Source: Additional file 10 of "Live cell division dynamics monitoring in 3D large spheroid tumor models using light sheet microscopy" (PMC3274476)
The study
The authors grow large multicellular spheroids from human cancer cells and build a light-sheet microscope (SPIM), with a physiological chamber and Phytagel sample holders, to try to image nuclei in 3D in living spheroids.

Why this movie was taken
It is part of the live-imaging test on an HCT116 human colon carcinoma spheroid, with no drug treatment mentioned, kept at 37°C and 5% CO2. A subpopulation of the cells expresses histone H2B fused to the far-red protein HcRed, which labels nuclear DNA and chromosomes (shown in grey); unlabelled cells are not seen. The single panel is a 3D rendering (Fiji 3D viewer) of an enlarged region of the spheroid, with red x, y and z axes. White arrows mark two cells picked out by the authors. The source stacks were 100 slices, 1 µm apart, recorded every 3 min with a 10× objective. No clock or scale bar is seen in the frames supplied, and the playback interval is not stated for this file.

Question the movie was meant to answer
What can be seen of the shape, arrangement and position of the labelled chromatin in individual cells of a living spheroid over time?

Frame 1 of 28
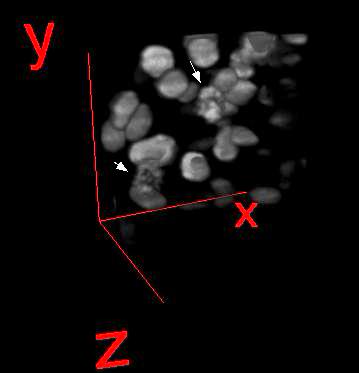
HCT116 colon carcinoma cells packed into a spheroid grow as a three-dimensional mass, a simple model of an avascular tumour. In other spheroids, cells near the surface cycle while those deeper down run short of oxygen and nutrients, so dividing, resting and dying cells can coexist. Here histone H2B-HcRed sits in the nucleosomes and reports how DNA is packed. In interphase the chromatin fills a smooth nucleus; in mitosis it condenses into chromosomes that align and separate; in apoptosis it collapses and breaks into dense balls. The movie tests whether these states can be followed in single living cells, without drug treatment.

Most labelled cells are now probably in interphase, since their chromatin forms smooth, evenly filled round or oval nuclei, some pressed together in small groups. The dark gaps may hold unlabelled neighbours rather than empty space. Two arrowed cells differ. One has chromatin gathered into bright, knobbly clumps; the other has a dimmer, grainy mesh with dark holes, squeezed between two smooth nuclei. Both could be condensing chromosomes in early mitosis, but the separate lumps also fit apoptotic fragmentation. A single time point cannot decide: alignment and separation into two sets would support mitosis, whereas scattering or persistent fragments would favour death. The flat faces on some nuclei are cuts at the volume's edge.

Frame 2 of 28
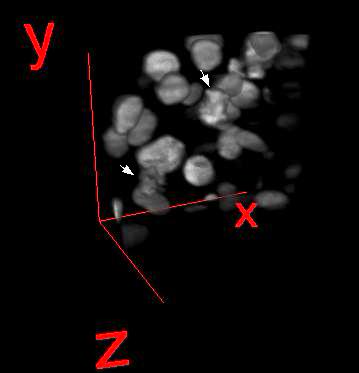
The upper arrowed cell has rearranged its chromatin: H2B-HcRed that lay in separate knobbly lumps now forms a more continuous, ridged bright mass. The lumps have neither scattered nor rounded into isolated balls, so this leans slightly toward condensed chromosomes being gathered by a spindle, as in prometaphase. No flat plate or pair of daughter sets is visible, however, and a dying nucleus can also shrink and change shape, so death remains possible. The lower arrowed cell keeps its dim, coarse chromatin between its neighbours, with less distinct holes, and shows no sign of alignment.

Beyond the upper cell, an unarrowed cell may be separating its chromosomes: one small, lumpy cluster has become two bright, compact bodies with a gap between them. Two chromosome sets in anaphase would look like this, but so would a dying nucleus breaking apart. Most other nuclei stay smooth and keep their neighbours, as expected for interphase cells held in a packed tissue. They have shifted together, which suggests the whole spheroid moved rather than cells migrating. That movement could also expose different cut faces, so the changed face of the large nucleus beside the lower arrowed cell need not be chromatin remodelling.

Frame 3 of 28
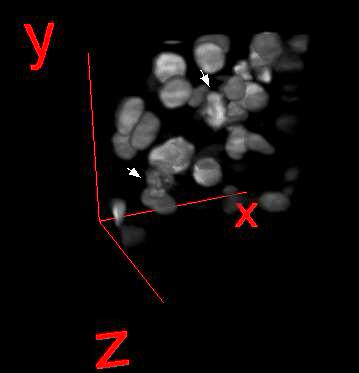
The upper arrowed cell is probably drawing its condensed chromosomes into a metaphase plate. Its H2B-HcRed mass has narrowed to roughly four-fifths of its earlier width while keeping its length, leaving a bright, upright bar with uneven edges. Kinetochore microtubules and chromokinesins would gather chromosomes this way; a collapsing apoptotic nucleus would more likely shrink in all directions or break into balls. This strengthens the case for mitosis, though a dimmer shoulder remains on one side, so alignment may be incomplete or the plate seen obliquely. Only separation into two sets would settle it.

The lower arrowed cell keeps its dim, grainy chromatin without gathering it, so its state is still unresolved. Beyond the upper cell, the two small, bright bodies have moved slightly farther apart and remain similar in size. This favours daughter chromosome sets in anaphase, though fragments of a dying nucleus are not excluded. Most smooth interphase nuclei have again shifted together and kept their neighbours, consistent with movement of the whole spheroid.

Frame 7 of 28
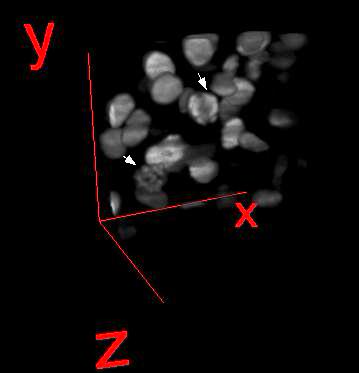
The upper arrowed cell is probably just entering anaphase. It held its chromosomes as a bright bar through frame 6, which broadened only modestly into a knobbly oval, as expected of a metaphase plate seen nearly edge-on. Within one frame the bar has opened into a lobed ring whose two brightest sides flank a dim centre. The flanks have parted at right angles to the former plate, which is the direction of the spindle, so the dim centre is more likely a gap opening between sister chromatids than a plate turned to show its face. A turned spindle remains possible, because chromosomes seen along the spindle axis can also form a ring.

The lower cell's chromatin remains dim, but it forms short, thick strands around small dark holes and has neither balled up nor scattered. That now fits condensed chromosomes in prometaphase better than a dying nucleus, although no alignment is visible. The two small bodies beyond the upper cell, which parted in the opening frames, have become dimmer, smoother and more elongated, as daughter nuclei would while decondensing; apoptotic balls would more likely persist. The dark spot in the large nucleus is probably a nucleolus, intermittently exposed as cut faces shift.

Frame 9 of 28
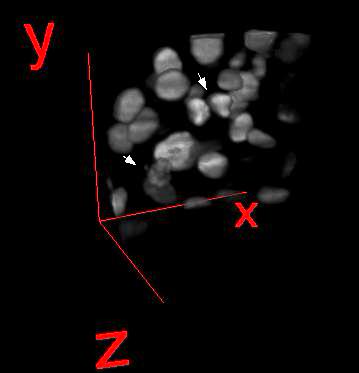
The upper arrowed cell has divided its chromosomes, which settles its state as mitosis rather than death. The ring of H2B-HcRed parted in frame 8 into two bright sets of similar size, whose centres are now about a seventh farther apart and which look smoother. Presumably separase cut the cohesin holding sister chromatids together, and the spindle is pulling them to opposite poles. The sets are still separating, so this fits anaphase. They lie on either side of the earlier dim centre, which supports reading it as the opening gap. Cytokinesis cannot be judged, because the membrane is unlabelled.

The lower arrowed cell's dim mesh has abruptly narrowed into a lumpy column, and its holes have closed. Its chromosomes are probably being gathered by the spindle in prometaphase; shrinkage of a dying nucleus is less likely, since the strands have not rounded into balls, but a changed viewing angle could exaggerate the narrowing. The surrounding interphase nuclei stay smooth, so these mitoses proceed among stable neighbours.

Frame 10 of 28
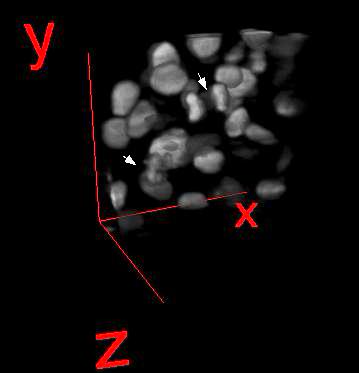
The upper cell's daughter chromosome sets are probably in late anaphase, because they are still moving apart and remain compact rather than rebuilding nuclei. Both H2B-HcRed masses have narrowed from rounded wedges into bright bars, roughly parallel and lying across the line of separation, with the gap between their centres about a tenth wider. This is the expected form of two chromatid sets seen nearly edge-on: microtubules pull the centromeres poleward while the elongating spindle pushes the poles apart. The narrowing need not mean tighter packing, since a slight turn could also thin the bars. Light microscopy in other cells placed maximal compaction in late anaphase, whereas electron microscopy of human RPE1 cells found chromosomes already expanding by then (PMC11346515). The faint halo around each may be uncondensed H2B-HcRed or simply blur.

The lower cell's chromosomes are probably still gathering: a brighter streak now runs through the dim mesh, as if many lie in line, while dark gaps alongside suggest others remain outside it. This fits late prometaphase, though no complete plate can be seen at this angle. Its interphase neighbours have shifted together without dividing.

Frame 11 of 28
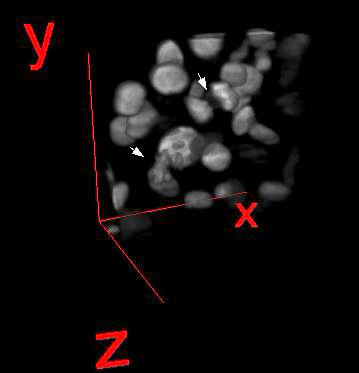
The upper cell's daughters are probably leaving anaphase and starting telophase: their chromosome sets have slowed their separation and begun to broaden. The gap between their centres has hardly changed, while both H2B-HcRed bars have widened. The set farther from the upper arrow tip is now a dimmer, smoother oval, as expected if the same DNA loosens into a larger volume. Its sister is still bright and lumpy, so it may be less decondensed, or turned to show a broader face. In other human cells, falling Cdk1 activity and returning phosphatase activity let chromatin relax as the nuclear envelope re-forms; neither is labelled here. Because a turn of the sets could also widen them, continued smoothing in later frames is needed to confirm telophase.

The lower arrowed cell has probably drawn its chromosomes into a metaphase plate. In this oblique rendering the chromatin still looks like a holed mesh, stretching from the face of the large nucleus down across a dim, smooth neighbour. A flat projection of the same spheroid shows it as a narrow, upright bar. The holes probably come from viewing an uneven plate at an angle, rather than from chromosomes dispersing again.

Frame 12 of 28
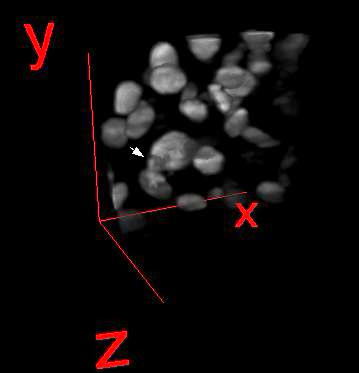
The upper cell's daughter chromosome sets are now separating only slowly, which fits the end of anaphase, but only one looks as if it is rebuilding a nucleus. The distance between their centres has grown by only a few per cent, so the spindle is probably close to finishing its work. One H2B-HcRed set remains a smooth, rounded oval, as expected in telophase. Its sister has narrowed again into a bright, lumpy bar, so its earlier broadening was probably a turn of the plate rather than decondensation. Sister sets usually decondense together in human cells, so the mismatch probably reflects different orientations: one nearly edge-on, the other more face-on. Telophase is therefore likely but not yet secure.

The lower arrowed cell probably still holds its chromosomes in a metaphase plate. Its bright, lumpy streak runs from the face of the large nucleus to the dim nucleus beneath it, and remains an upright bar in the flat projection; it has neither split nor broken into balls. The large nucleus has lost its distinct dark spot, which fits a nucleolus hidden again as the cut face shifts, rather than chromatin reorganising within one frame. Surrounding interphase nuclei have mostly shifted together.

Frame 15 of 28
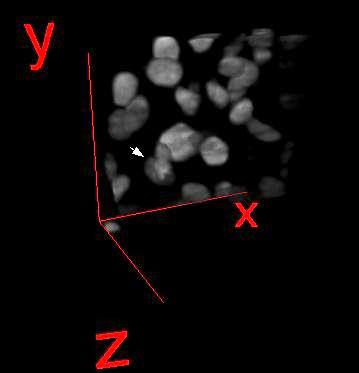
The upper cell's two daughters are now rebuilding nuclei, which makes telophase secure. The bright bar first widened into an oval, while its sister, which I had called smooth, turned lumpy again. Both then dimmed and evened out, and now resemble small interphase nuclei. The distance between them rose by less than a tenth and then levelled off, so this is chromatin relaxing after the spindle has finished its work. Their convergence supports orientation as the cause of the earlier mismatch. Probably falling Cdk1 activity has let condensin-compacted chromatin loosen and nuclear envelopes re-form, restoring access for transcription. At 3 min per stack, this took about 21 minutes from the appearance of two separate sets, a normal pace for human cells.

The lower arrowed cell still appears to be in metaphase. Its chromosomes form a column whose upper end lies as a small, rounded knob against the large nucleus and whose brighter lower end crosses the dim nucleus beneath. The flat projection shows these parts as one narrow, upright bar, so the knob is probably one end of the plate rather than a separate small nucleus. The sister chromatids have not begun to part.

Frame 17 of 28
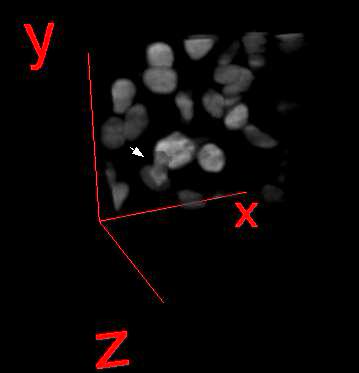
The lower arrowed cell is probably still waiting in metaphase, while the upper cell's daughters stay in interphase-like form. Its chromosomes remain one column, with the rounded upper end across the face of the large nucleus and the bright ridge below it on the dim nucleus. No gap has opened between sister chromatids and no fragments have dispersed. In the flat projection the column is still a single upright bar, as it has been since about frame 11, so the plate has lasted roughly 18 minutes. In freely grown HCT116 spheroids metaphase averaged 13 ± 5 minutes (PMC5993719), so this is slightly long but not abnormal.

Among the small nuclei in the middle of the region, which include the upper cell's probable daughters, one has narrowed while its neighbour has become broader and rounder. Both keep smooth H2B-HcRed, so turning or squeezing in the packed tissue explains this better than a return to mitosis. A bilobed mass at the spheroid region's flank now looks like two separate ovals. It never condensed first, so these are probably two touching interphase nuclei rather than a new division.

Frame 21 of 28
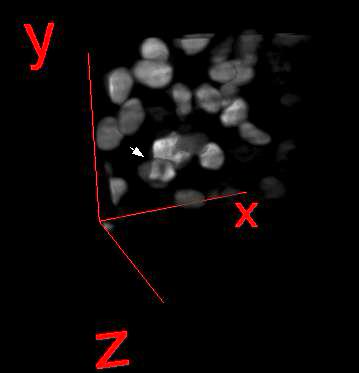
The lower arrowed cell has entered anaphase. Its column of H2B-HcRed opened at frame 18 into an oval rim around a dim centre, and the rim has now become two bright, knobbly, roughly parallel masses flanking a widening gap. The centres of the masses moved slightly farther apart between frames 20 and 21. This repeats the upper cell's sequence from bar to ring to two sets, so the dim centre is probably the gap between sister chromatids being pulled apart, rather than a nucleolus or a prometaphase ring. Part of the late brightening is shared by other nuclei. The dim, smooth nucleus behind the masses is the neighbour that has lain beneath this cell from the start.

The dim patch on the large neighbour has spread beyond its edge toward the next nucleus. It is more likely another nucleus overlapping it than chromatin loss, and it is separate from the central dark spot seen earlier, which still fits a nucleolus. The small nuclei in the middle, probably including the earlier daughters, remain uncondensed, consistent with interphase. A clear boundary now divides the bilobed mass at the flank, supporting two touching nuclei.

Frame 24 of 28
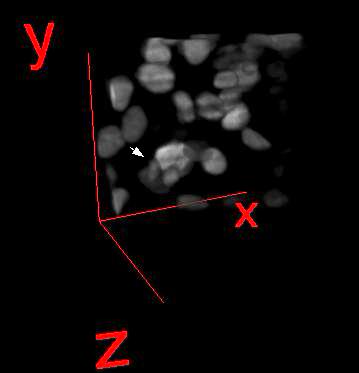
The lower arrowed cell is passing from anaphase into early telophase. The two bright masses of H2B-HcRed around its dim centre lost their connections and became two separate small bodies, about a fifth farther apart than before. Both then dimmed, and the brighter one became rounder and smoother. This order fits the spindle parting the sister sets before their chromatin begins to loosen. The bodies differ in brightness, probably because one partly overlaps the dim nucleus behind it; apoptotic pieces would usually stay dense and bright, and would not follow a plate that split in two. The dim nucleus persists as a separate, overlapping neighbour.

The other cells remain in interphase. Dark bands crossing several nuclei run in the same direction, so they are probably light-sheet shadows rather than chromatin splitting. The dim patch now overlaps the neighbouring round nucleus too, supporting an overlapping nucleus.

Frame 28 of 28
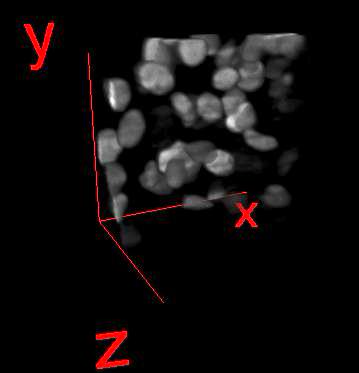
The lower cell's daughters are probably rebuilding interphase nuclei, as expected in telophase. The daughter in front of the large nucleus has changed from a small, bright knob into a wider, dimmer, smooth oval, as expected if the same H2B-HcRed spreads through a larger volume while chromatin loosens and the re-formed envelope imports protein. Dense apoptotic fragments would not usually expand and smooth out like this, although a dim region already lay beside the knob, so overlap may exaggerate the swelling. Its sister, nearer the arrow's former position, remains lumpier and is harder to separate from the dim nucleus behind it, so equal recovery cannot be shown. The bodies lie about a fifth farther apart than at frame 24. The large nucleus's arch shape fits this daughter overlapping it, rather than loss of its own chromatin.

The dark bands across the central nuclei have faded without any nucleus splitting, supporting shadows. More nuclei have appeared along the region's edges, probably because the spheroid shifted within the imaged volume; none was seen to arise by division. Both arrowed cells have thus divided their chromosomes among mostly uncondensed neighbours, and the unarrowed pair beyond the upper cell probably came from a third division.

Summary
HCT116 cells in this spheroid form a packed mass where most nuclei stay in interphase while individual cells divide. H2B-HcRed shows how tightly DNA is packed. Times count from frame 1 at 3 min per stack, as shown by the clock on the flat projection of the same spheroid; frame 19 repeats frame 18, so later times are 3 min shorter than the frame count suggests.

The upper arrowed cell began with condensed chromosomes (frame 1), gathered them into a bar (frame 3, 6 min) and opened into a lobed ring as anaphase began (frame 7, 18 min). Two chromosome sets stood apart by frame 8 (21 min), as expected when cohesin is cut and the spindle pulls sister chromatids apart. Separation slowed from frame 11 and ended by about frames 13–14, and both sets loosened into small, smooth nuclei by frame 15 (42 min).

The lower arrowed cell followed the same course later. Its coarse mesh was probably prometaphase chromosomes; they gathered into a plate by about frame 11 (30 min), opened into a ring at frame 18 (51 min), formed two masses by frame 21 (57 min) and separate bodies by frame 24 (66 min). One had widened and smoothed by frame 28 (78 min). An unarrowed cell beyond the upper one probably also parted its chromosomes in frames 1–3. Other nuclei mostly shifted together.

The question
The movie answers the question well for chromatin and only partly for whole cells. Individual nuclei can be followed in a living spheroid, and interphase chromatin is distinguishable from mitotic chromatin. Frames 1–6 show the upper cell's condensed chromosomes and plate, frames 7–12 their separation and frame 15 their relaxation. Frames 18–24 show the lower cell's separation. Frames 17 and 28 show smooth nuclei keeping their arrangement.

The oblique rendering hides the lower cell's plate, which is clear as a narrow bar in the flat projection. Turning, overlap, cut faces and shadows can imitate chromatin changes, and not every chromosome can be followed. Unlabelled neighbours, membranes and spindles are unseen, so cytokinesis, spindle behaviour and the complete tissue arrangement cannot be judged.

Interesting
1. The lower cell progressed slowly: at least about 30 minutes before its plate formed and about 20 minutes in metaphase, against about 12 minutes in metaphase for the upper cell. In HCT116 spheroids prometaphase averaged 14 minutes when free and 23 minutes in agarose, while metaphase averaged 13 minutes (PMC5993719). Crowding against the large nucleus, or illumination stress, could cause the delay. Confidence is moderate for the timing and low for the cause. Spindle and checkpoint reporters, at lower light doses, would test it.

2. The upper cell's probable daughters remain side by side at frame 28. They drifted slightly farther apart until about frame 14, then came back to roughly their late-anaphase spacing. Crowding, adhesion or a persistent midbody bridge could hold them together. Confidence is moderate for the spacing and low for the cause. Membrane and midbody labels, and comparison with sparse two-dimensional cultures, could separate these explanations.

3. The nucleus beside the lower cell looks larger than most and has a dark central spot (frame 11), which persists in the flat projection. It could be a G2 or polyploid nucleus with a large nucleolus. Confidence is low, since other nuclei overlap it. Three-dimensional segmentation, DNA-content measurement and a nucleolar marker would decide, and longer imaging could show whether it divides.

